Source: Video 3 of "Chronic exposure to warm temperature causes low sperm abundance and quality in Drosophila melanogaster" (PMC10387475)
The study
The authors keep adult male flies at 18 °C, 25 °C or 29 °C for 5 to 20 days and examine sperm production, transfer to females and function.

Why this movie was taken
It is the 29 °C example in a set of three (the others are 18 °C and 25 °C). w*; ProtB-GFP; dj-GFP males were kept at 29 °C for 20 days in total, the last three with young y w virgin females. Sperm storage organs were freshly dissected from a female into Grace's medium and filmed at once on a fluorescence zoom microscope. Green is GFP: Protamine B marks sperm nuclei and Don Juan marks sperm tails. Single panel; the two arrows mark the pair of spermathecae and the asterisk marks the seminal receptacle. Other green tissue is not identified. Scale bar 100 µm. 61 frames; the printed clock reads 09.893 s in the last frame, but the first-frame label is unclear, so frame interval and duration are uncertain.

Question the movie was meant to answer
Is there GFP-labelled sperm in each marked storage organ, and does it move, and how?

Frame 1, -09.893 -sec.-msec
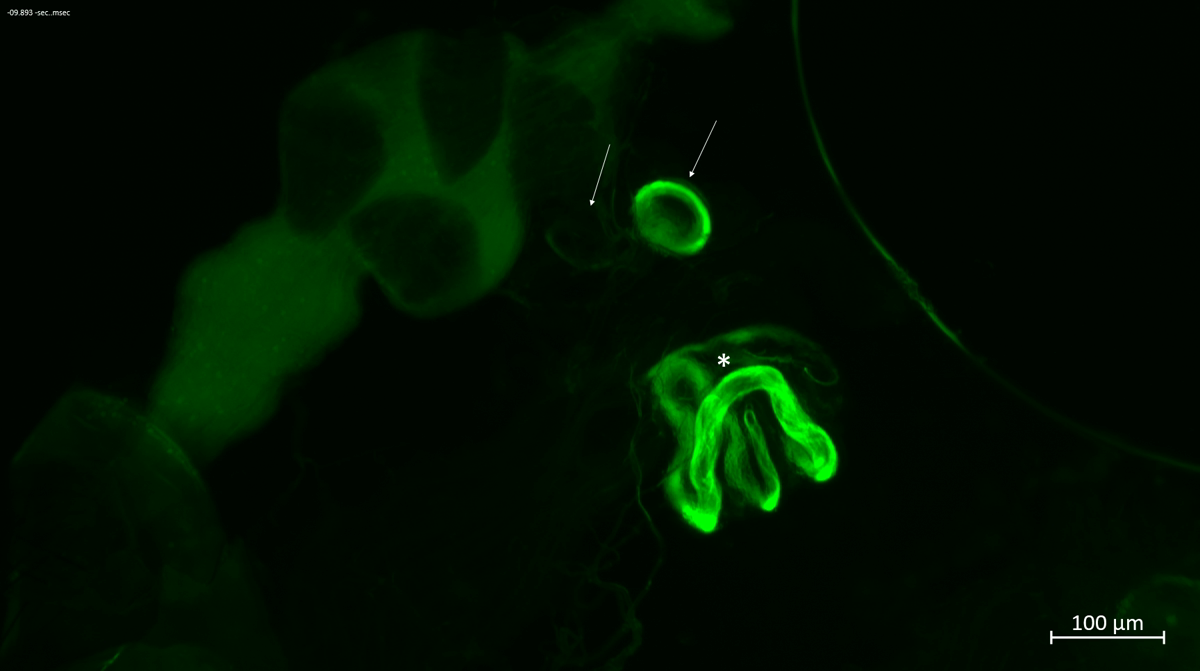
A mated female fly stores sperm in two kinds of organ: the seminal receptacle, a long, blind, folded tubule that is known to be the main source of sperm for fertilisation (PMC10847118), and two spermathecae, cuticle-lined capsules that hold a longer-term reserve. A Drosophila sperm is nearly 2 mm long, so it must lie folded along the tubule or coiled inside a capsule. Sperm motility, together with female muscle and secretions, is known to support storage and release. Here the sperm come from males kept at 29 °C, so the test is whether heat-exposed males still deliver sperm that reach storage and beat there.

The receptacle is well stocked: Don Juan-GFP tails probably make the lengthwise strands that run in parallel through its loops, with signal strongest at the bends, where tails may crowd or the tubule folds over itself. Separate Protamine B-marked heads cannot be resolved there. The two spermathecae differ. One has a strong rim and a weaker interior, consistent with tails coiled around the lumen. Capsule cuticle can also fluoresce, but the partner capsule, with the same kind of cuticle, gives only a faint arc, so most of the strong rim is probably sperm. Inside the faint capsule lies one short rod under 10 µm long, as expected for a needle-shaped sperm nucleus (PMC4232549), so it probably holds a few sperm rather than none. A single frame cannot show whether any of them are moving.

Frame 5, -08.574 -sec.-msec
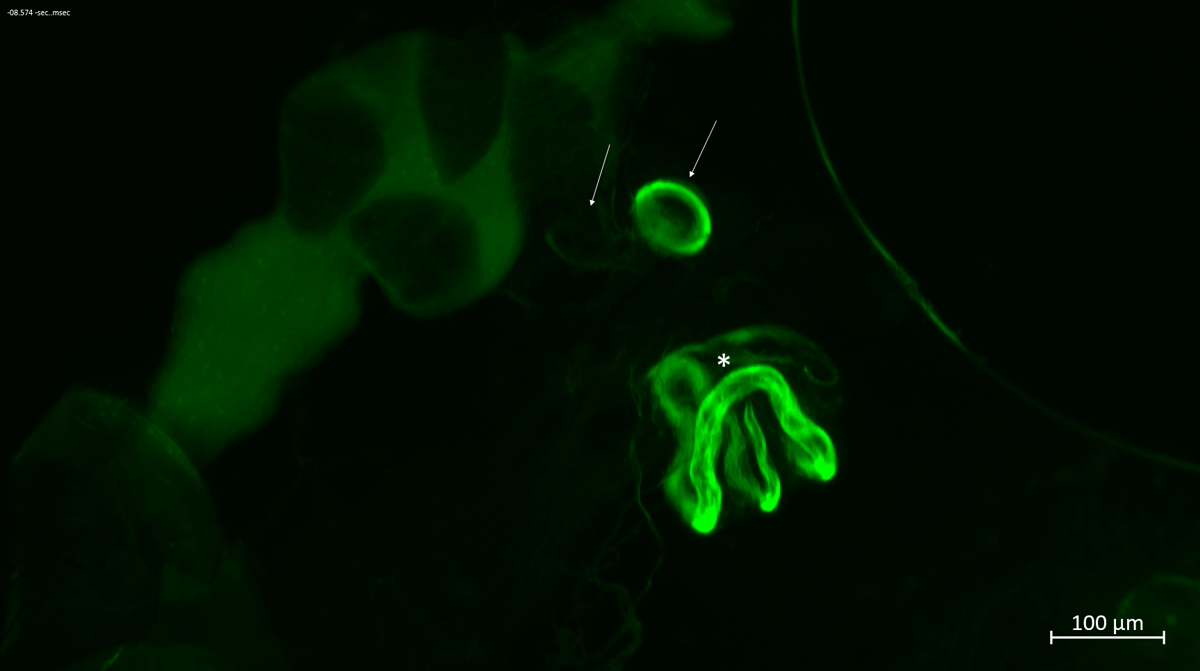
The sperm stored in the seminal receptacle are moving: within about 1.3 s the Don Juan-GFP strands in its loops rearrange while the neighbouring spermatheca and surrounding tissue stay in place, which rules out drift of the whole preparation. In the thin middle loop, a rounded hairpin of signal closes to a narrow point in the first third of a second and then stays narrow. In the large loop, the strands become more sinuous and the limb near the first spermatheca's side straightens and slims at its bend more gradually.

Beating tails, crowded side by side, probably slide and bend together as bundles, so males kept at 29 °C have delivered at least some motile sperm. The changing limb outline suggests the tubule's muscle may also be squeezing, which would move sperm passively. Frames a third of a second apart are probably too slow to follow single beats.

The nearly empty spermatheca adds clearer evidence, because single sperm can be followed there: its short rod, probably a Protamine B-marked head, shifts about 7 µm in one second inside a capsule that does not move. The strongly labelled spermatheca changes only slightly in its interior.

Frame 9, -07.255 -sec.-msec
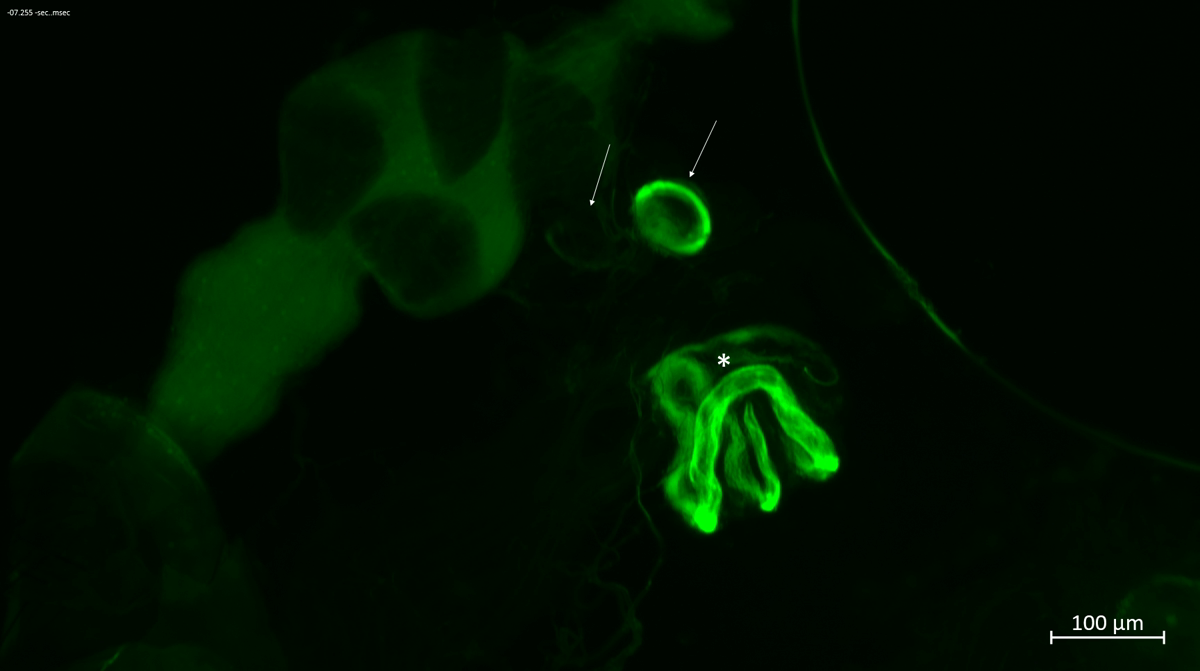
The receptacle now shows two kinds of motion at different speeds, probably from different sources. Within the large loop, the Don Juan-GFP tails cross, separate and realign from one frame to the next, especially over the arch, as expected if crowded sperm keep beating against each other and the wall. More slowly, the limb farther from the middle loop's base on the outer side loses its waist, and its rounded bend narrows and swings outward by several micrometres, mostly late in the interval. The opposite limb also reshapes, its lower strands parting above the dense bend.

This progressive change in the limbs fits a slow squeeze by the tubule's muscle, although collective pushing by the sperm could also deform a thin wall. Neither moves the mass out: both bends stay densely labelled, so the sperm are churning in place. The middle loop keeps its narrow form.

In the faint spermatheca the first rod fades from view and another, or the same one, comes into view beside the wall, probably a sperm head swimming in and out of focus. In the strongly labelled spermatheca fine strands show in the interior and shift slowly, the first sign that sperm move there too.

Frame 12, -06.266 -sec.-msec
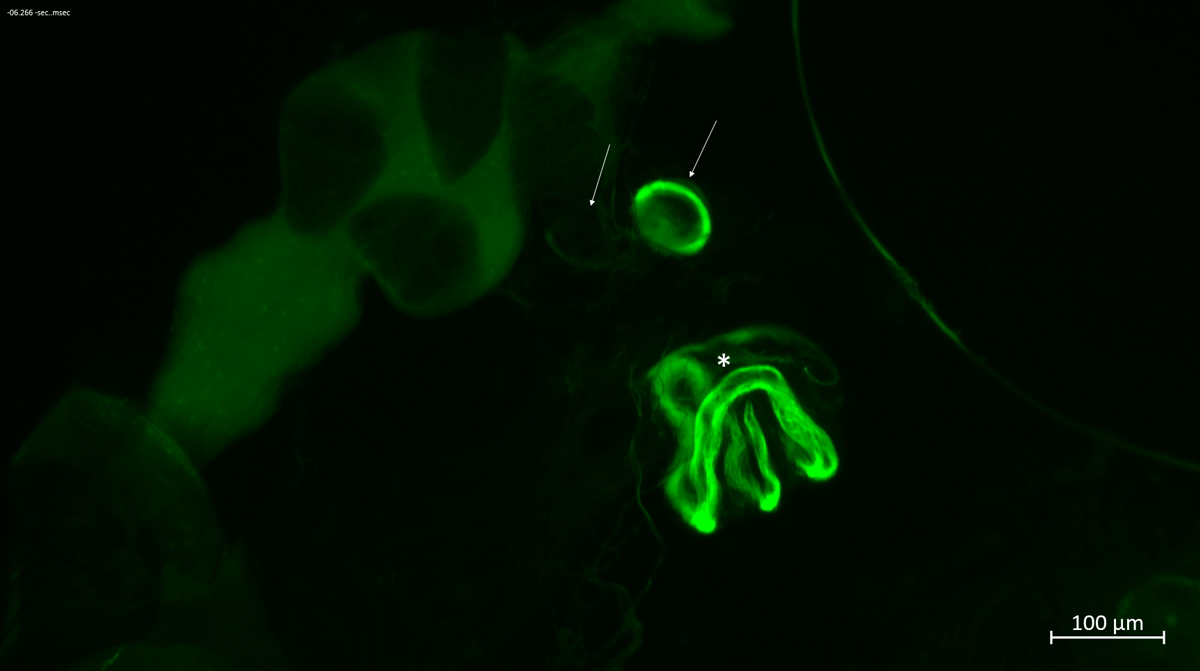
The sperm in the outer bend of the large receptacle loop spread out again over about a second, undoing the narrowing seen just before. The compact plug of Don Juan-GFP signal first broadens and rounds, then opens into a U with a darker centre, as if tails that had been pressed together now turn around the bend along its wall. Sperm therefore are not jammed there. The reversal would fit the tubule's muscle relaxing after a squeeze, but beating tails redistributing themselves, or the bend tilting in focus, could look similar.

Over the arch, the tails gather into two bands along opposite sides of the loop with a dimmer core between them, while in the outer limb they form a finer criss-crossing mesh. This continued reorganisation supports active beating, since a simple squeeze would not readily re-sort neighbouring strands. The opposite bend stays dense, and the middle loop shows no clear change.

In the faint spermatheca the rod-shaped head glides lengthwise along the capsule wall, some 8 µm in a second. Movement along its own axis, with the capsule still, is what a swimming sperm would produce and a squeeze of the receptacle would not. The strongly labelled spermatheca changes only slightly.

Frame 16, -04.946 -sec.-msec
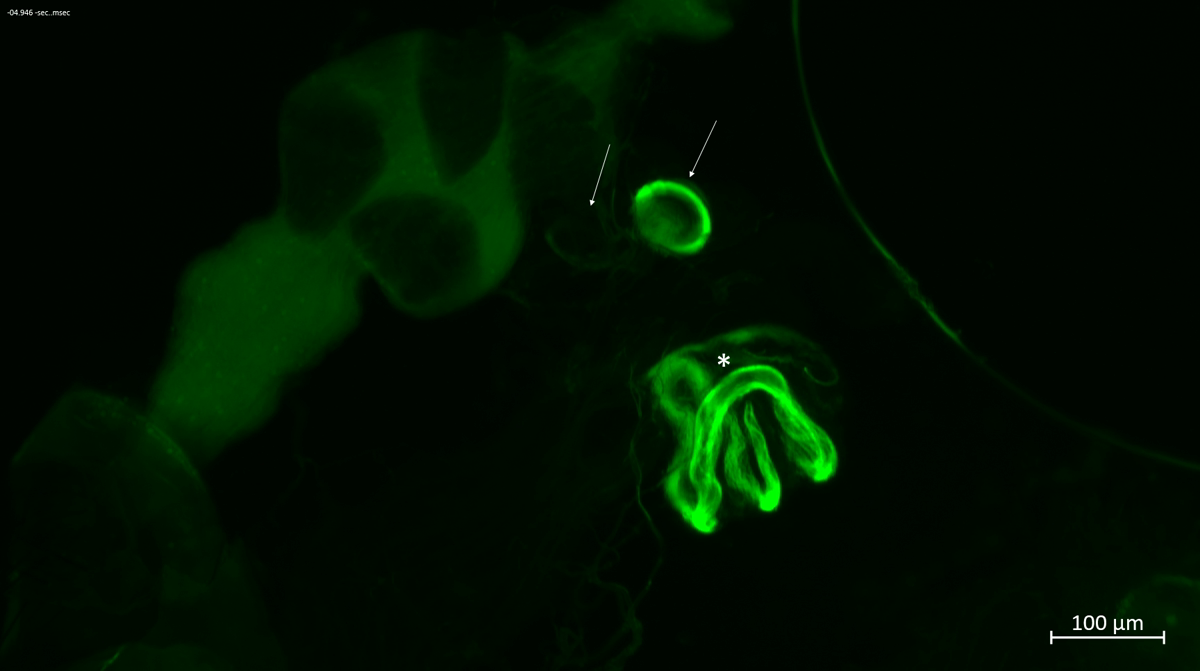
The activity now reaches the spermatheca-side bend of the large receptacle loop, which had stayed dense until now. Just above the bend, the Don Juan-GFP tails bow outward over the last two-thirds of a second or so, forming a small bulb below a narrowed neck, and the packed tip loosens into a hook. A ring of tubule muscle tightening at the neck could push sperm into the segment below. Equally, long tails confined in a blind tubule could buckle as they beat; without a label for the wall or muscle, these cannot be separated.

At the outer bend, the open U closes again into a compact tip within about two-thirds of a second. This repeated opening and closing suggests a reversible cycle, whether muscular or sperm-driven. The middle loop also becomes active, its strands separating and crossing as its lower limb thickens, mainly at the end, so movement is no longer confined to the large loop. The arch keeps its two wall-side bands.

The head in the faint spermatheca speeds along the wall to its far end, about 13 µm in a second, and a second rod comes into view nearby. At least two sperm are therefore present there, and at least one is motile. The strongly labelled spermatheca's interior brightens slightly around its centre.

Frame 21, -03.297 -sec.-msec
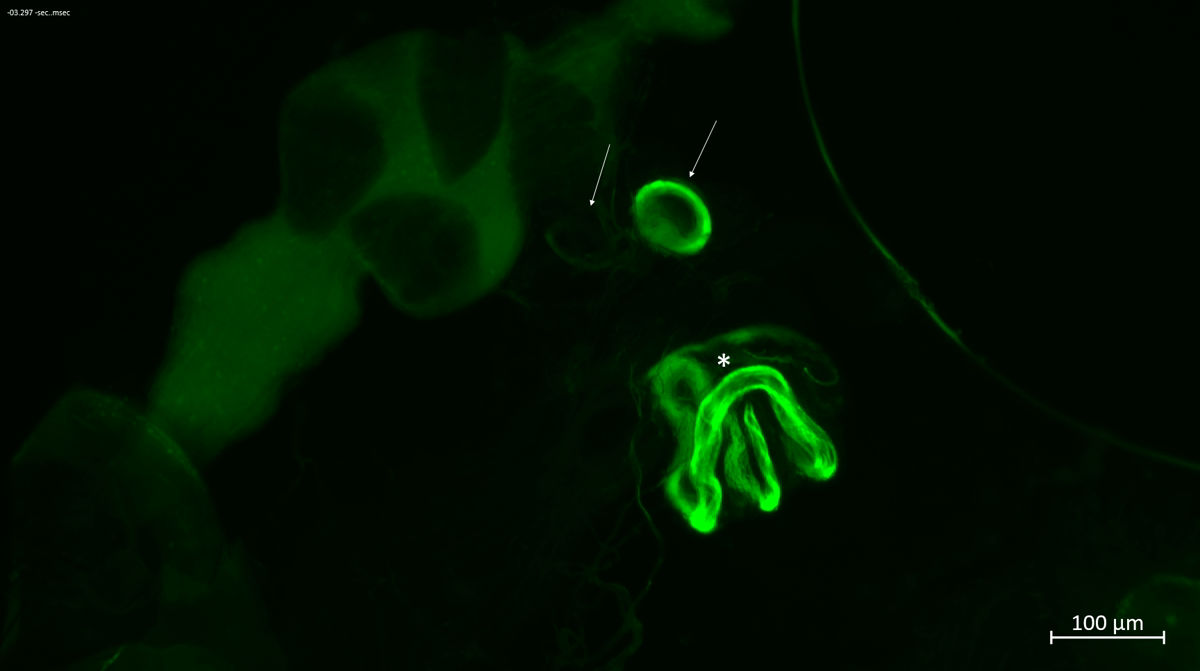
The sperm at the spermatheca-side bend separate and repack in two neighbouring places. The hook of Don Juan-GFP tails at the tip closes into a dense, rounded plug within about two-thirds of a second and stays closed. Just above it the small bulb opens into a ring around a dark centre, lasts about a second under a tightly pinched, strand-crossed neck, and fills again at the end. A passing squeeze should have emptied or moved that bulb, so its opening and closing in place slightly favours long tails coiling and buckling there, though a sustained constriction remains possible.

Along the arch, the two wall-side bands persist, with strands crossing the dimmer core by the end. The outer bend loosens, tightens and then opens again into a mesh. In the middle loop, one limb bows sideways and becomes wavy while the other stays straight, more like local bundle bending than squeezing of the whole loop. Sperm are re-sorting without net transport.

In the faint spermatheca one rod lies against the wall and fades, while the second stays a few micrometres away. The strongly labelled one loses a bright patch on its rim and its interior dims, so sperm along the rim probably shift there.

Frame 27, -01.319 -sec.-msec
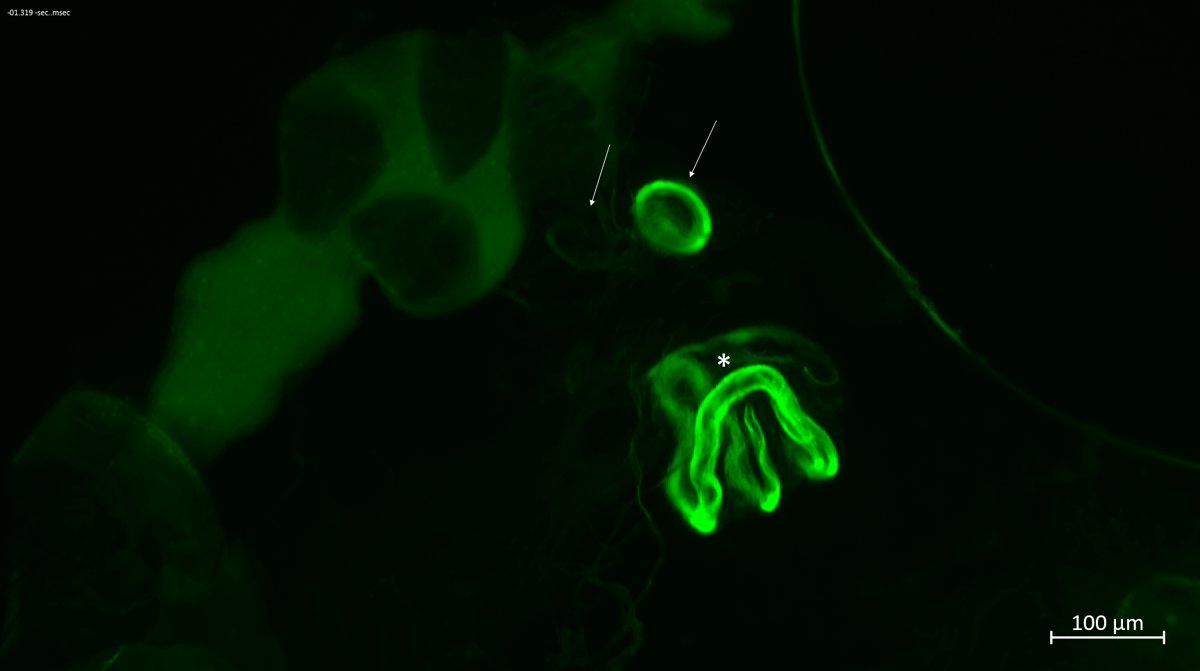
The sperm at the spermatheca-side bend form the same ring again, which suggests that they fall back into a favoured packing in the tubule rather than mixing at random. After filling, the bulb reopens around a dark centre above the dense plug and lasts about a second. A coil that returns in the same place supports tails bending in confinement over a brief squeeze. On the arch, Don Juan-GFP tails blur briefly and then keep two wall-side bands around a dimmer core. Long tails bent around a curve may settle along the wall because that eases their bending, though the core could simply hold fewer tails or lie out of focus.

The outer limb changes later: its mesh gathers into wavy lengthwise bundles, its inner edge indents, and the bend below loosens. Buckling bundles or local muscle tightening could do this. The middle loop's strands keep shifting.

In the faint spermatheca a rod-shaped head leaves the wall and swims lengthwise across the capsule, covering about 20 µm in the last second, while the second rod stays behind. This is the clearest swimming so far, from a sperm that no crowd can be pushing. In the strongly labelled one the interior brightens over the last two-thirds of a second.

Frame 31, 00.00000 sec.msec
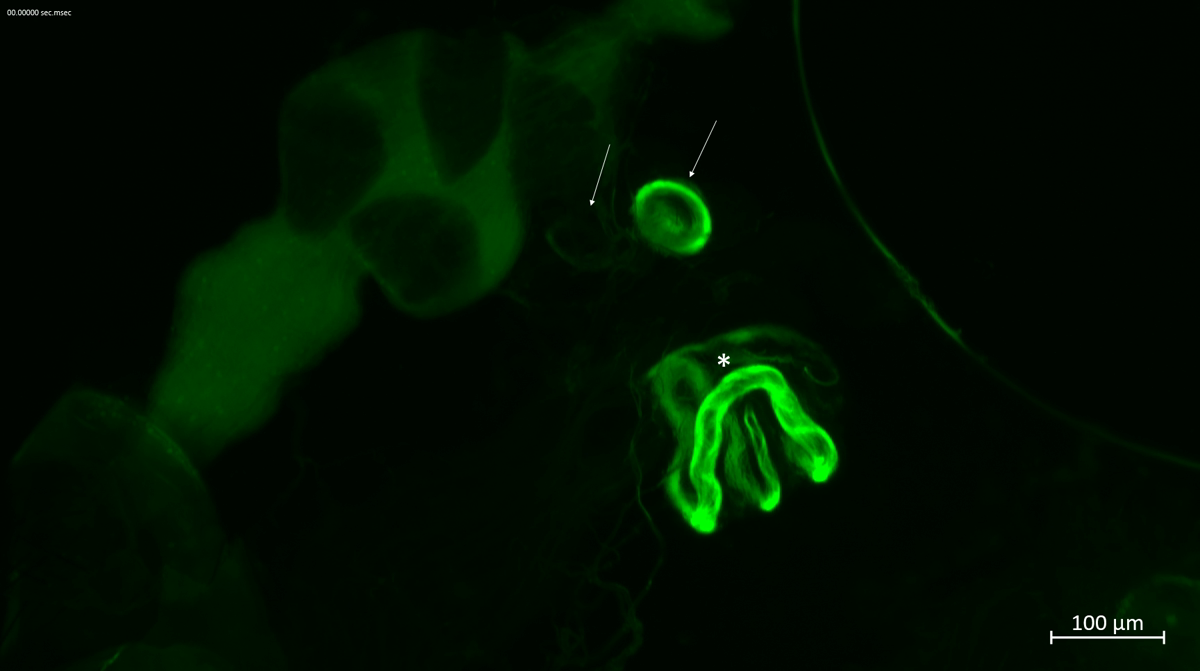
The sperm in the outer limb of the large receptacle loop now form the neck-and-bulb shape seen earlier at the opposite bend, so this deformation can occur at either end. Over about a second the limb's waist sharpens, the Don Juan-GFP tails below it swell into a rounded bulb with a dense tip, and strands come to cross the neck. Muscle tightening at the neck could do this, as could long tails buckling where the tubule turns.

On the spermatheca-side limb the small ring closes over the same period and its strands realign lengthwise, so that coil was reversible. The arch's two bands become less distinct as strands cross between them, mostly after the first third of a second.

The strongly labelled spermatheca now gives better evidence of motion: its interior signal regroups toward the centre while its rim stays fixed, probably tails shifting inside a rigid capsule, though focus could contribute. In the faint one, the swimming head continues to the far side of the capsule and is lost. A pinpoint then appears a few micrometres farther on for two frames and vanishes. Its total signal is about four times that of the head, so it may be a particle or several heads together rather than the same sperm.

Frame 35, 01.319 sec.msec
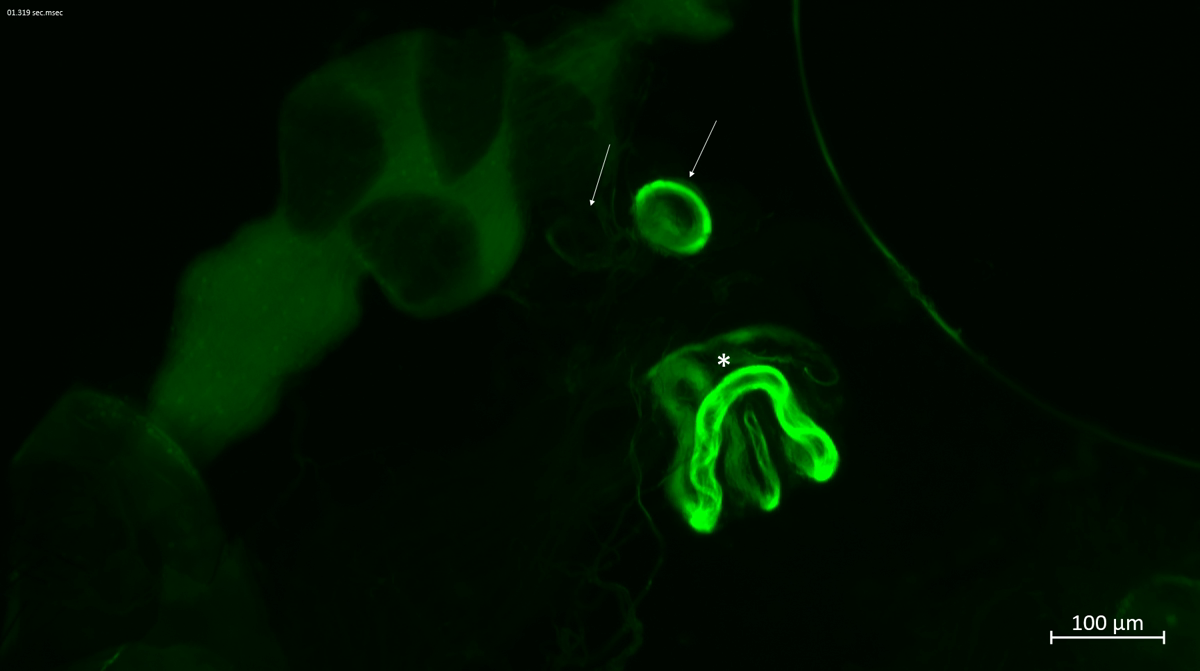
The sperm in the outer bend now open out from the dense tip, while the neck above them persists. The Don Juan-GFP tails hold their compact bulb for the first third of a second, then spread into a wider hook around a darker centre, and the limb above slims. Sustained muscle tightening could keep that neck while tails turn around the bend, but coiling tails could maintain the same shape.

On the spermatheca-side limb, lengthwise strands progressively cross and become strongly wavy, as expected if beating bundles buckle in a confined tubule. The arch loses its two bands for about two-thirds of a second and then recovers them, so its sperm return to the same packing. Beside the spermatheca-side bend, the dimmer limb loses its sharp strand, the dark centre of the fainter coil above it shrinks, and the middle loop dims by nearly a fifth; the tubule may be shifting, with a change in focus possible.

In the brighter spermatheca, the interior signal spreads from the centre toward one side within a fixed rim, strengthening the case for slow sperm movement there. In the faint one, only the second rod remains in view, nearly still near the wall.

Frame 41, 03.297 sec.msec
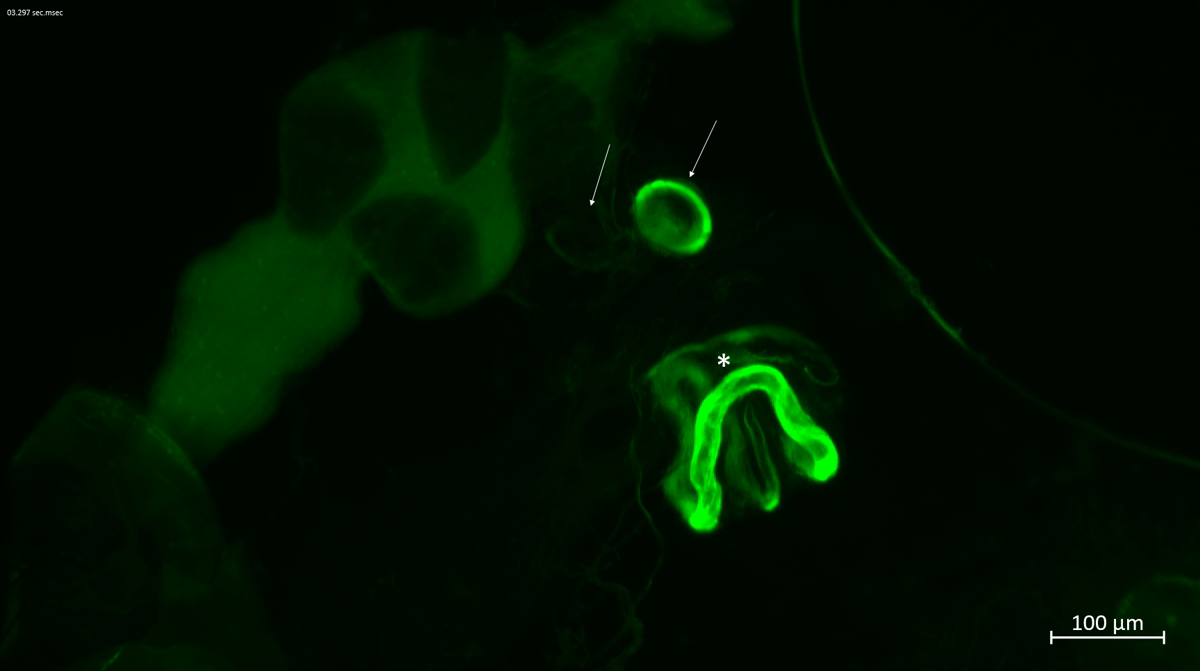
The sperm in the spermatheca-side limb of the receptacle relax out of their buckled state. Over about the first second the wavy Don Juan-GFP strands straighten through a fine criss-cross mesh, then settle into smoother lengthwise bundles, and the limb's outline evens out with them. Buckling therefore reverses while the bend below stays dense, consistent with beating bundles realigning. The receptacle is known to carry circular muscle (PMC10847118), which would narrow the tube more readily than pull it straight, so a muscular cause is less direct here.

The outer bend stays hooked: its tip remains densely packed while the dark pocket inside the hook changes shape without closing. The sharp neck above it broadens, so that constriction was temporary. The arch keeps its two bands around an uneven core.

The middle loop loses over a quarter of its signal and its strands thin, while the arch stays bright. Some tails may have left the loop, but no outflow is visible, and tilting out of focus is at least as likely. The dim limb beside the spermatheca-side bend bulges outward, favouring some movement of the tubule itself. The brighter spermatheca shows only a small further change, and the faint one's remaining head stays near the wall.

